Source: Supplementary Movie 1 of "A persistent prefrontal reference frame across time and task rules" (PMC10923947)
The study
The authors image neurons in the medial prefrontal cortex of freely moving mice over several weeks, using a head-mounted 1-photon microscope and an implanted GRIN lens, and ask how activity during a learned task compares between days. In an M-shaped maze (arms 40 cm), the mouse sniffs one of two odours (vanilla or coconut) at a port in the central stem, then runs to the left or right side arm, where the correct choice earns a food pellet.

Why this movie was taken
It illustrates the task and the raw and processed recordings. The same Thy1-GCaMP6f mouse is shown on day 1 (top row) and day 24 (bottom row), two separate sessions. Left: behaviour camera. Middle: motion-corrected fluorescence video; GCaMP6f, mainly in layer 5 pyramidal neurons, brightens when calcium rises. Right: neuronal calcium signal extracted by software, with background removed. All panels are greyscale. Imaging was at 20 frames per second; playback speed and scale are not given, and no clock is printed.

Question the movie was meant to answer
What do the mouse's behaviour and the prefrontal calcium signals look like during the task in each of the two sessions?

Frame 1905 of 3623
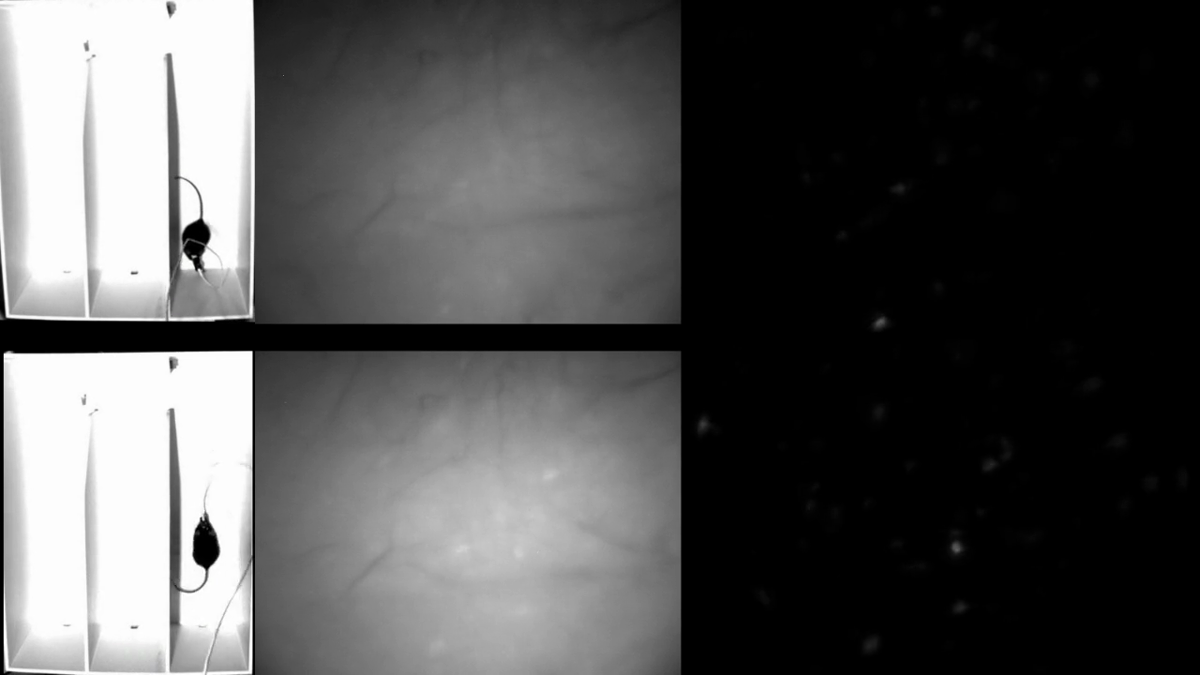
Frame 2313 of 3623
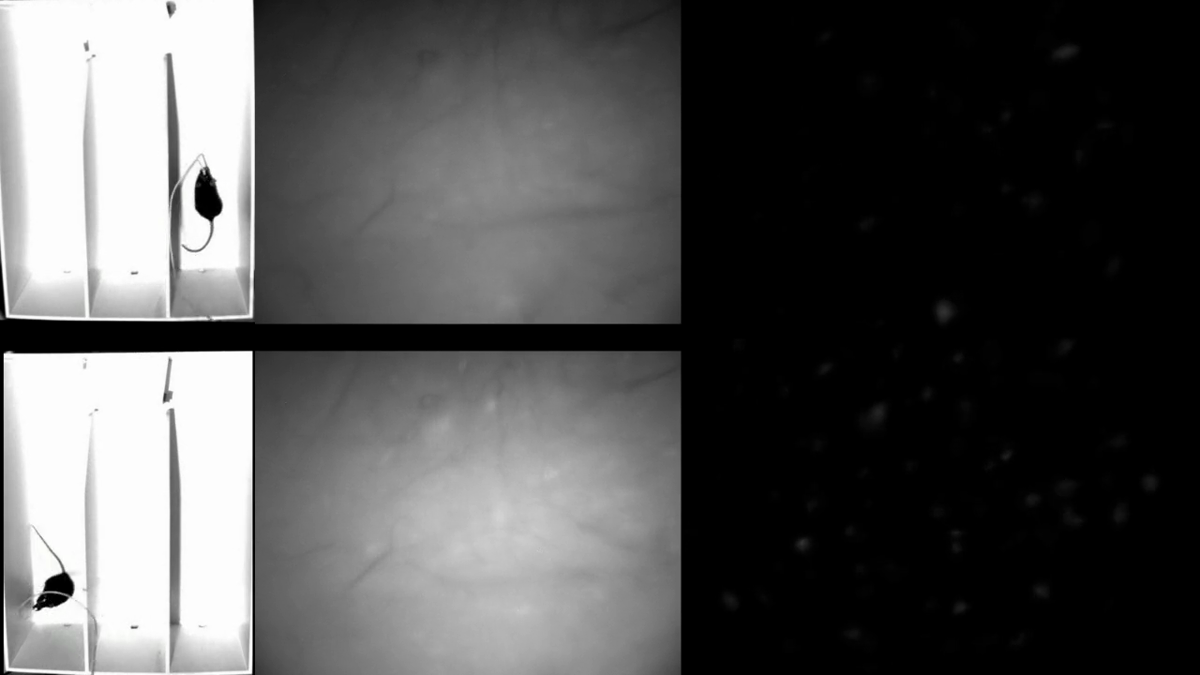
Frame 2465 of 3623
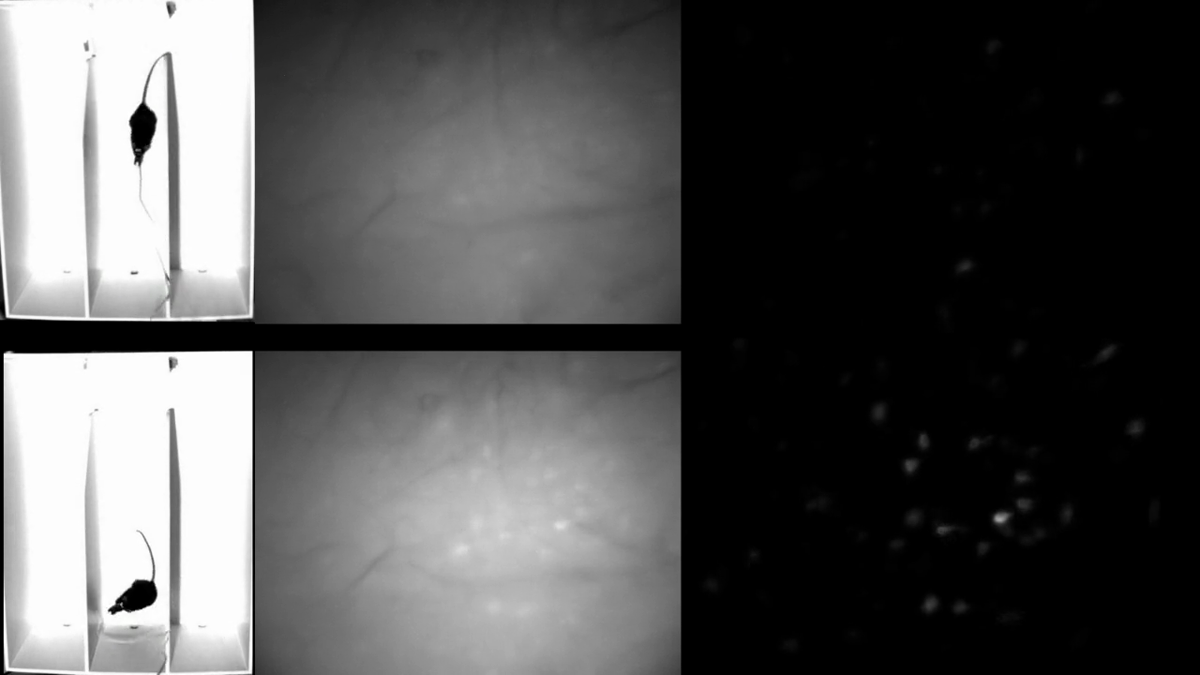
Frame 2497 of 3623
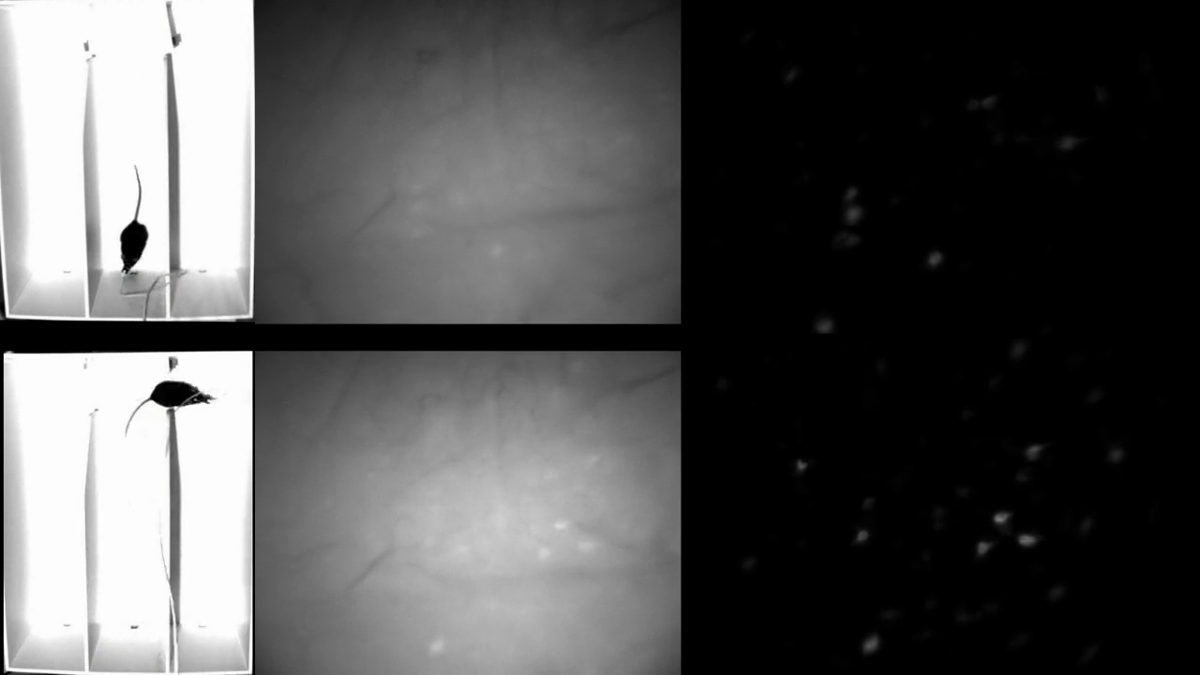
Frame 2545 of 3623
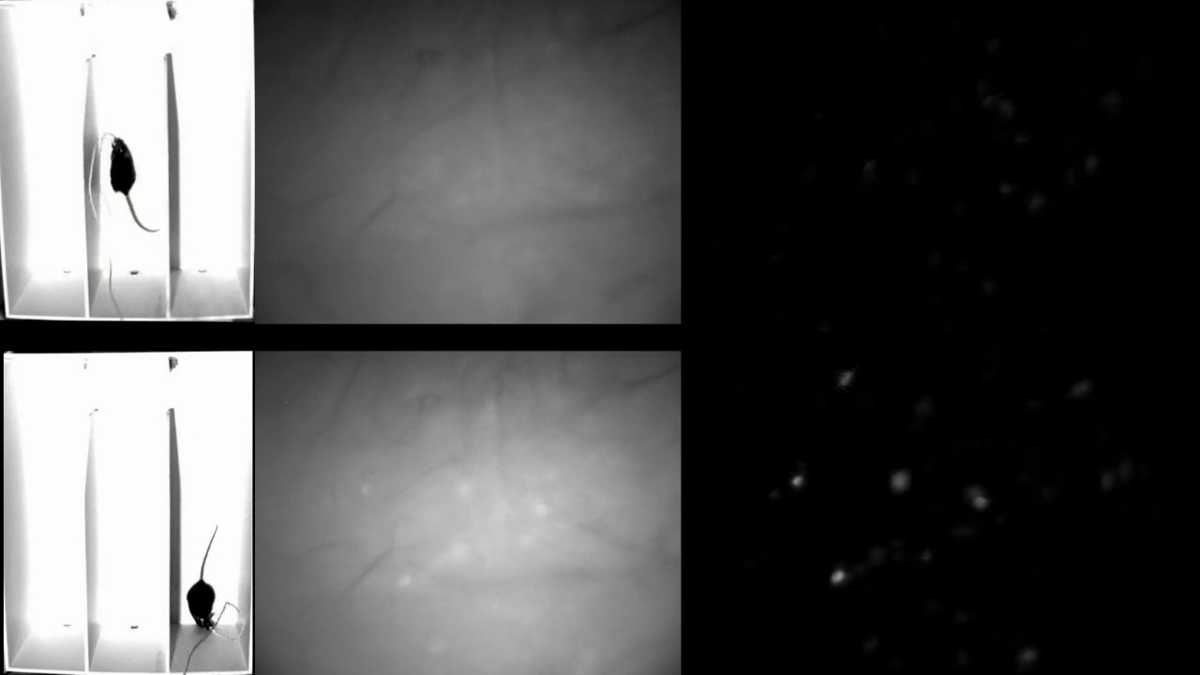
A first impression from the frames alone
Arm-end quieting fails on the one short visit. In the other day 24 pauses the population falls to a few active cells and the mouse stays about 420 frames or more. Here about 12-14 cells stay active with turnover, and the mouse begins to leave after about 200 frames, from the same place and after the usual arrival neurons fire. Arrival, location and standing head-down therefore do not suffice to quiet the population. Eating, or resolution of the outcome, would explain it. Missing reward could instead actively drive firing. It is a single visit.

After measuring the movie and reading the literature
Prefrontal cells stay active on one brief stop
On one of ten complete stops at the end of a maze arm, this mouse's prefrontal neurons did not go quiet as they did on the other nine; the mouse kept its nose at the port and soon left, most likely because no food pellet came, although the pellet itself cannot be seen.

Two tests that the explanation needs come first. Whether the mouse got a pellet cannot be checked: there is no outcome log, odour record or view of the mouth. And my timing test of posture against quieting does not survive removal of one visit.

What is seen is solid. At the end of a maze arm this mouse's prefrontal population falls nearly silent on nine of ten complete visits. On the third left visit of day 24 it does not. In a matched window 13.6 cells per frame are active, against 3.1-8.8 in the other five day 24 visits. The raw panel agrees and brain motion is negligible. The stay lasts 224 frames instead of 434-497. Arrival cells fire as usual (r = 0.92-0.95), then other cells take over in succession.

The first reader thought the posture was the same. It was not: on this visit the mouse stays stretched with its nose at the port until it backs off to leave, whereas on the other nine it becomes rounded, as a mouse holding food would. One day 1 visit is telling: the mouse searches for about 150 frames, rounds up late, and its neurons quiet just then. Over nine visits the two delays correlate at 0.96. Without that visit the correlation is 0.65 (p = 0.08), and alignment to posture is no tighter than alignment to arrival. Stretched samples are also quiet in 8 of 15 cases on one visit and 3 of 10 on another. Posture is thus an imperfect sign of eating.

The likeliest account is an error trial. Pellets were given only in the correct arm and mice are right about 80-85% of the time. Place or elapsed time alone is contradicted by two visits only. Whether missing reward excites cells is untested: 9 of 15 pause-selective cells also fire during the wait on one visit that does quiet, against 2 expected by chance, yet the late day 1 visit lacks the pattern.

The paper analyses correct trials only. Fig. 2a plots sparse reward epochs; the other main figures and the supplementary captions contain no outcome comparison. A later study with this task and method already reports more population bursts in error trials, and rat work ties prefrontal reward responses to consumption, although another pellet study mainly finds excitation. What remains new is one visit's detail; many logged error and delayed-pellet trials would decide it.

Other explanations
1. Missing reward actively drives firing (an omission signal), about 30%, and compatible with the main reading. For: new cells follow the arrival cells. Against its being specific: of the 15 cells most selective for this pause, 9 also exceed 20 grey levels in the head-down wait of visit L3095, which does quiet; chance gives 2.0 of 15 drawn from all 173 ROIs, of which 23 pass (p below 0.0001; drawing from all ROIs favours already active cells), and 9 of 15 again if L3095 is left out of the selection. Patterns correlate 0.62. This suits continued waiting or searching. But the day 1 late visit does not show the pattern (r = 0.12, permutation p = 0.09, partial r -0.09), which counts against a general waiting code too.
2. Any resolution of the outcome quiets the population, about 10%. Against: the mouse gives up and leaves with brightness still about 80-130. Positive resolution and eating cannot be separated.
3. Movement or stillness, about 5-10%. Against: frame difference overlaps quiet windows; small head or jaw movements are not resolved.
4. Place or elapsed time alone, about 10%. Two visits speak against it (flagged, and day 1 late); in the other eight, arrival times quieting as well as posture does.
5. Imaging artefact, under 3%.
6. Correct arm but pellet absent, lost or refused, about 10-15%: not excluded; same neural reading.

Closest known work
Nearest: PMC12999172 (opened; same odour-guided task and mPFC miniscope imaging, citing the source study): population burst rates are higher in error than in correct trials (p = 0.0014), pooled over sampling, outward and reward phases. Same: task, method, direction. Left over here: one visit showing sustained activity specifically during the wait at the arm end, with turnover of cells and without the usual posture change.
PMC3622888 (opened; rat mPFC): reward-related activity is driven by start of licking rather than reward delivery; about a third of neurons distinguish correct from error. Same: tied to consumption and outcome. Differs: mixed increases and decreases, liquid reward, rats.
PMC3583875 (opened; rat PL/IL): mainly excitation at pellet delivery or collection, only 4-7% of neurons inhibited, and no excitation at unrewarded presses. This differs in sign from the quieting here.
Search results only, not opened: PMC8277349, PMC12775431.

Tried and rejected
Claim that posture times quieting better than arrival: withdrawn as a general claim, since it rests on one of nine visits and vanishes without it. Motion-correction failure, duplicates, display effects: rejected. Gross movement as sole cause: not supported. Pause pattern as carried-over arrival, sampling or departure activity: rejected. Same waiting cells in the day 1 late visit: not supported (121 of 173 ROIs active on both days). Burst at frames 875-905 sharing the pattern: no, r = -0.05. No conversion to seconds, as playback speed is not given.

